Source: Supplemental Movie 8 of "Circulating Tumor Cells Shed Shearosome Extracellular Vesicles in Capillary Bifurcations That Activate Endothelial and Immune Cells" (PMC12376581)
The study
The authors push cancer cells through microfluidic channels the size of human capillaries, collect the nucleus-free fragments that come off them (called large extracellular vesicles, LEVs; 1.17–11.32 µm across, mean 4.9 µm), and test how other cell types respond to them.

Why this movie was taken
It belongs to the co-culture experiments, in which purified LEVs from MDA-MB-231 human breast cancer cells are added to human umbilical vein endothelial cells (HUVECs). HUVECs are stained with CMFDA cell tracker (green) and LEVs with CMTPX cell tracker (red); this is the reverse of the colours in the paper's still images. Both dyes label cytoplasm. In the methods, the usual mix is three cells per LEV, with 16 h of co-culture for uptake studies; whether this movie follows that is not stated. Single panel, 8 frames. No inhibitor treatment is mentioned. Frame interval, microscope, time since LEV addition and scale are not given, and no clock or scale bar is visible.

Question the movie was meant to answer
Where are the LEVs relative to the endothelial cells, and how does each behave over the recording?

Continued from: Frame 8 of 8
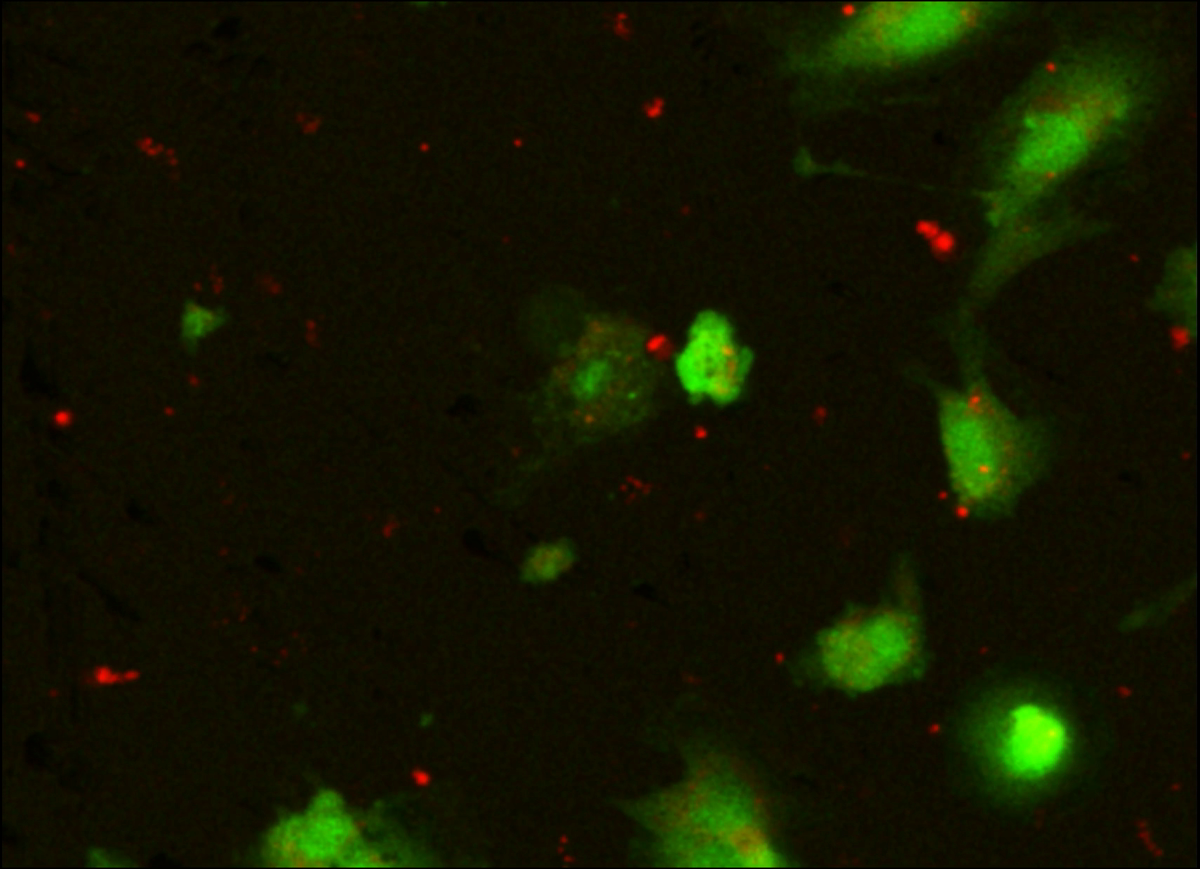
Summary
Sparse HUVECs remodel their edges, probably by actin-driven protrusion and actomyosin retraction, while tumour-cell LEVs lie stuck to the dish, touch cells or drift. No interval or scale is given, so timing is by frame. Frame 1 repeats the end state in frame 8, leaving seven distinct time points; the change from frame 1 to frame 2 is not an event.

In frame 2 the compact cell already holds out short processes, and in frame 3 one becomes an arm over its flat neighbour. It withdraws the arm in frame 4 and pushes a lobed protrusion beside a small LEV in frame 6. The protrusion broadens in frame 7 and is gone in frame 8. The spread cell's lower tip meets or overlaps its neighbour from frame 2, thins in frames 5 and 6 and retracts to a blunt end in frame 7. A vacuolated cell at the field edge also draws in a process in frame 6. The large cluster repeatedly swings toward and away from the upper cell.

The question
Partly answered. Most LEVs lie outside the HUVECs. Of 61 CMTPX spots detected in frame 2, 23 hold their places through frame 8, mostly on bare substrate and some over cells; others shift or reshape without visible dependence on cells. A few contact cell margins, including the LEV between the compact and flat cells, which is never seen to enter either, though it finally touches or slightly overlaps the flat cell's margin. The best candidates for bound or internalised material are the two CMTPX spots in the spread cell and the CMTPX-rich patch in the compact cell, present throughout. Neither follows local CMFDA brightness, so simple bleed-through does not explain them, but without depth, surface attachment remains possible. The fainter CMTPX haze is a similar fraction of CMFDA in most spread cells, so bleed-through may account for it. The protrusion beside a LEV in frame 6 captures nothing, and no complete uptake event is seen.

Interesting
1. As the spread cell's tip retracts (frames 6–8), the lower CMTPX spot moves inward about three times as far as the upper one. It could be internalised cargo or a surface LEV coupled to cortical flow. I am fairly sure it moves with the cell, but unsure of its location. Confocal z-stacks with a membrane dye, plus quenching or antibody labelling of external LEVs, would separate these. In other work, HUVECs took up much smaller, nanometre-sized membrane particles by routes including actin- and PI3K-dependent ones (PMC8005704); whether that extends to LEVs this large is untested here.

2. The compact cell repeatedly extends and withdraws without spreading, while keeping its CMTPX-rich patch on the side away from the flat cell. Weak adhesion, stress or blebbing could explain this, and LEV involvement is only a guess. The behaviour is clear, but its cause is not. LEV-free controls, actin and vinculin reporters, a viability dye and ROCK inhibition would test it.

3. The large cluster turns and changes outline beside the upper cell without being captured, touching or nearly touching its margin in frames 4 and 6 and standing off it in frames 5, 7 and 8. It may be a loosely tethered aggregate, whose size or adhesion could limit uptake. Confidence in loose association is moderate. Faster imaging, gentle flow and size-sorted single LEVs versus aggregates would test this.

